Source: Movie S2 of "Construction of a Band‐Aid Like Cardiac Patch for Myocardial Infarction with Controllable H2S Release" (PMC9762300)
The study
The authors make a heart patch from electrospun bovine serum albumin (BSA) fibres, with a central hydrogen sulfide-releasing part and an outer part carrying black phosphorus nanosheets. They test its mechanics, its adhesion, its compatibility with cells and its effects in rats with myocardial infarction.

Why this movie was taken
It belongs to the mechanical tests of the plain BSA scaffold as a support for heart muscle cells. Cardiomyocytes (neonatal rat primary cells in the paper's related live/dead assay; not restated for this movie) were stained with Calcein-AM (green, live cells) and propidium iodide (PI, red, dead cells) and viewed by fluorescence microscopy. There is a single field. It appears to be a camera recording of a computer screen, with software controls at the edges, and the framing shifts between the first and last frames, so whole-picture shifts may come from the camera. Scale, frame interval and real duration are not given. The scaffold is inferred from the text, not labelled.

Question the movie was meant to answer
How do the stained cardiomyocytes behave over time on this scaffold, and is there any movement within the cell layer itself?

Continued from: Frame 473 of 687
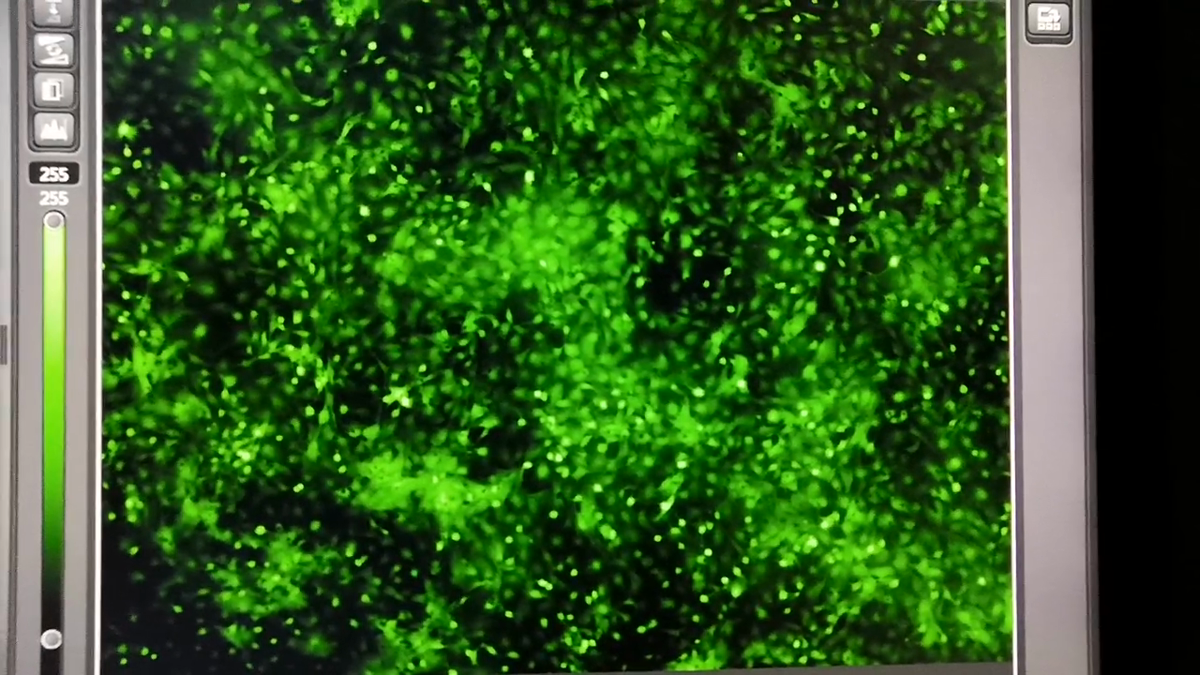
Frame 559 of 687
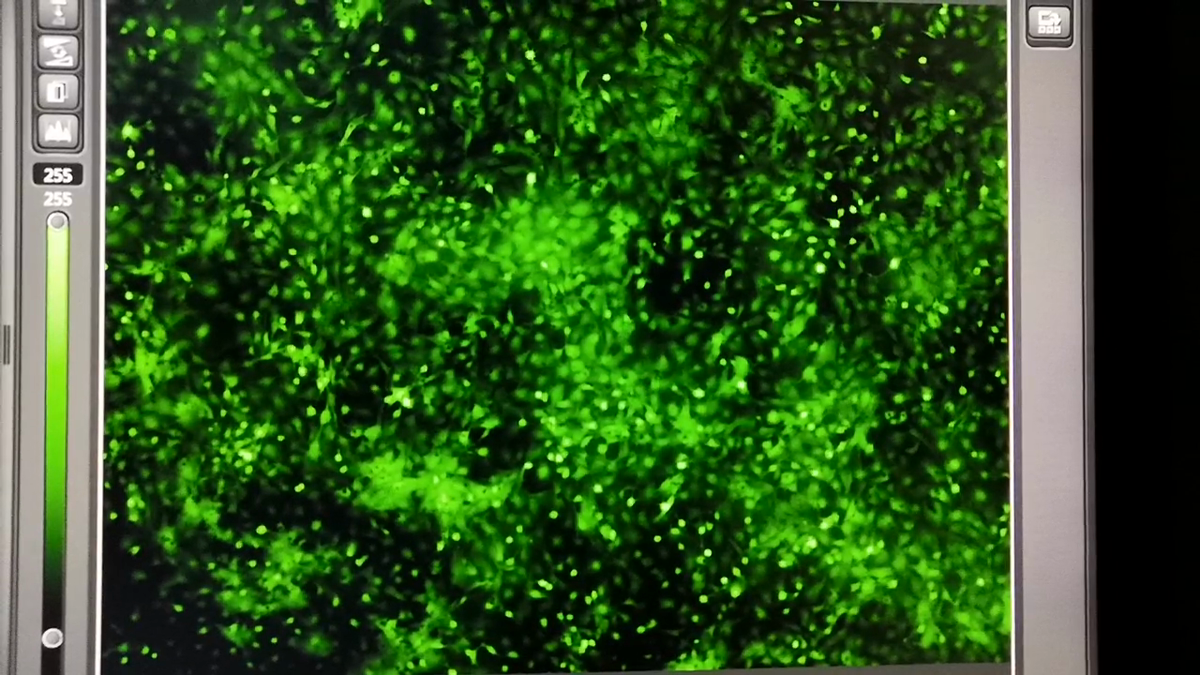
The glow of the central patch sways through two more full cycles of about 36 frames, and the stroke is uneven: it swings toward the neighbouring patch in roughly ten frames, rests, and drifts back over about twenty. A fast stroke and slower recovery would suit contraction followed by relaxation, although which direction is contraction is a guess, and a passively rocked mat could also move unevenly.

Focused cells remain still through it. Beside the dark gap at lower left, a bright paired cell keeps its distance from the rounded cell across the gap and from the bright cluster above, and the branching chain and tapered cell hold their contacts. The haze between cells darkens while the grey controls stay steady, so camera exposure does not explain it. Part of it is the sway itself, and the rest probably reflects photobleaching or a drift in lamp or microscope settings, because no single cell abruptly empties of calcein.

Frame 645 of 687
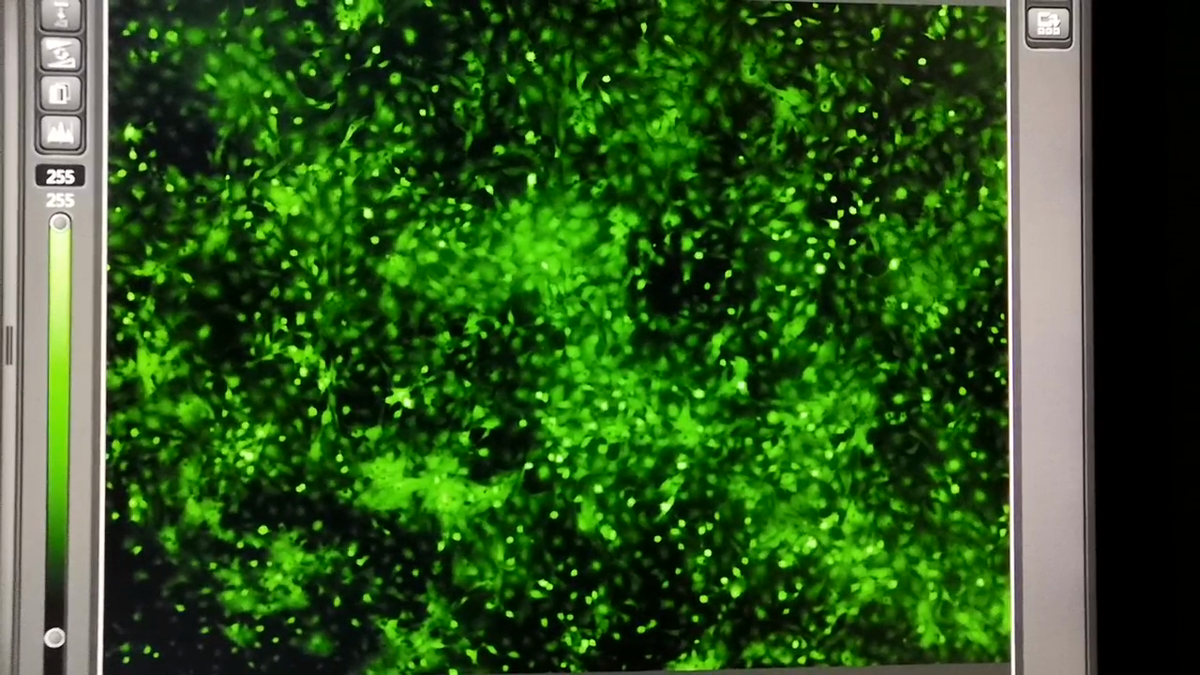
The blurred glow completes three more swings toward the neighbouring patch at intervals of about 35 frames. The monitor is therefore not showing a frozen picture; it is showing a moving specimen, either live or replayed.

The star-shaped cluster between the central patch and its neighbour is a good strain gauge, because contraction of either patch in this plane should pull it one way or stretch its thin processes. It keeps its distance from both patches while the glow sways beside it, and the nearby dark gap with a bright cell on its rim keeps its shape. Even rounded, probably weakly held cells do not swing along, so neither the whole sheet nor the fluid around these cells is visibly sloshing. The moving component is thus probably separated in depth from the focused cells, and attached elsewhere. Cells near the left border move slightly inward, but the border and its controls move with them.

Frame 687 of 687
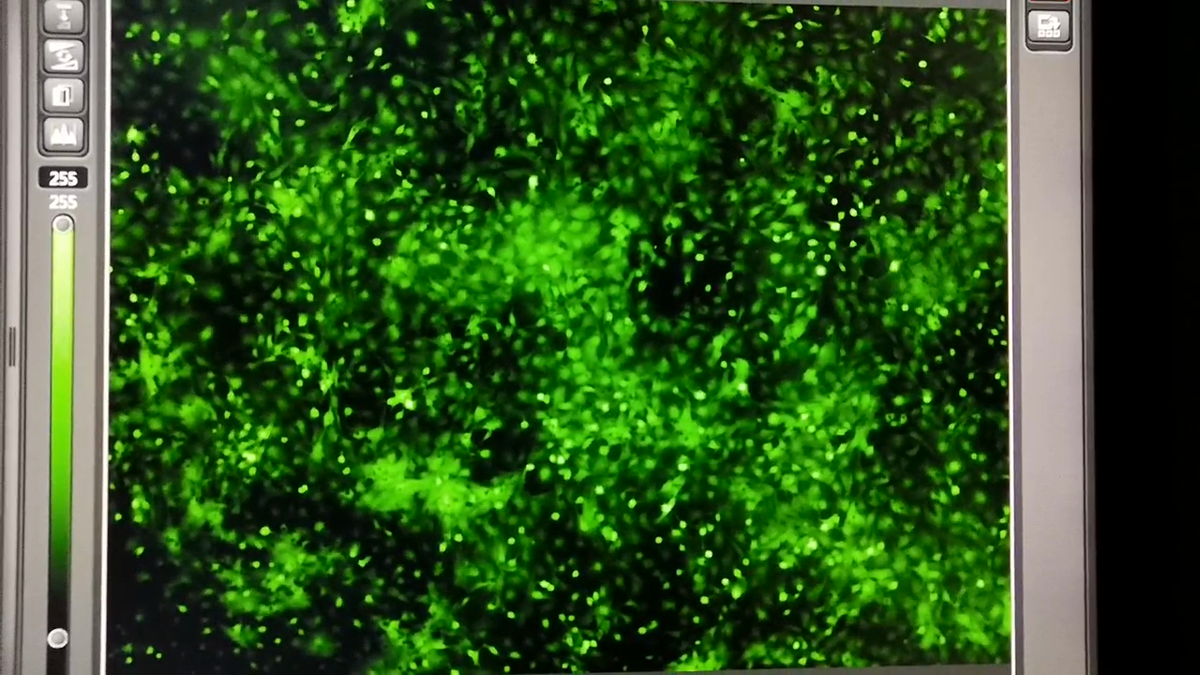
The glow sways once more toward the neighbouring patch, at about frame 669, and is returning as the recording ends, so the rhythmic process is still running. Focused living cells shift slightly downward, and those on the left slightly inward, but the neighbouring controls move the same way. The star-shaped cluster, its thin processes and the tapered cell keep their spacing throughout.

The movie therefore shows a crowded, mostly spread population that is alive, with esterases and membranes working well enough to make and hold calcein, and a rhythmic movement within its out-of-focus component. Spontaneous beating of myocytes, moving cells or mat at another depth, is the likeliest cause. It is not proved, because neither shortening cells nor fibres can be resolved, and an externally rocked mat or a moving reflection remains possible. The focused cells do not visibly contract. With PI apparently not displayed, the proportion of dead cells remains unknown.

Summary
Cells in this layer, probably neonatal rat cardiomyocytes on albumin fibres, convert Calcein-AM to a fluorescent product and hold it behind intact membranes, so the signal reports living cells, not calcium. In other cultures such cells couple through junctions and shorten together when calcium activates their sarcomeres, which would pull a compliant mat.

The layer is crowded but patchy, with spread cells merging into dense islands and small rounded cells in sparser gaps. Throughout the movie its out-of-focus glow sways along one axis, most clearly at opposite flanks of the central patch, while sharply focused cells stay still. About 20 swings occur, roughly 29 to 30 frames apart until frame 166, then one cycle of about 43, then mostly 32 to 39. The later strokes are quick toward the neighbouring patch and slower back. No cell was seen to migrate, detach, round up or abruptly lose calcein. Whole-field jumps at frames 365–389 and 467–473 followed the screen borders, so the camera caused them. Real time is unknown.

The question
Yes, there is movement within the layer, but only in its blurred component. It is not the camera, because the grey surround and controls neither move nor pulse with it, and the same regions sway after the camera is reframed. It also rules out a frozen stored image. The shift is roughly half a rounded cell's width, whereas the ring-like pair, branching chain and star-shaped cluster hold their spacing.

Spontaneous beating that carries cells or mat at another depth is the likeliest cause and fits the regular rhythm. At ordinary video speed it would be near one per second, slower than the 129 beats per minute of one neonatal rat culture (PMC3440323). Contracting cells and fibres are not resolved, so external rocking or a moving reflection is not excluded. With PI apparently not displayed, the dead fraction remains unknown.

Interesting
1. Blurred material sways while focused cells do not (all cycles). Focused cells could be pinned to a stiffer support, could be fibroblasts or quiescent myocytes, or could lie apart from a beating sheet. I am confident of the difference, not its cause. Refocusing through the depth of the culture while recording calcium, then adding blebbistatin, which blocks myosin, would separate these options and test whether contraction drives the sway.

2. The rhythm pauses between frames 166 and 209 and then runs slower, as the cells' fluorescence drops at frames 173–193 without any dimming of the screen surround. A change in lamp or microscope exposure could explain the drop; slowed pacing, a stalled display or uneven camera timing could explain the pause. A link is a guess. Recording with time stamps and stepped light intensity would test it.

3. Living cells form dense islands, and small, rounded, bright cells coexist with spread ones, especially in the gaps. Uneven seeding, fibre density or adhesion could cause the islands; the rounded cells could be weakly attached myocytes, stressed cells or another type. I am confident of the pattern, not the identities. Imaging fibres together with cardiac troponin T, vimentin and vinculin would test this.

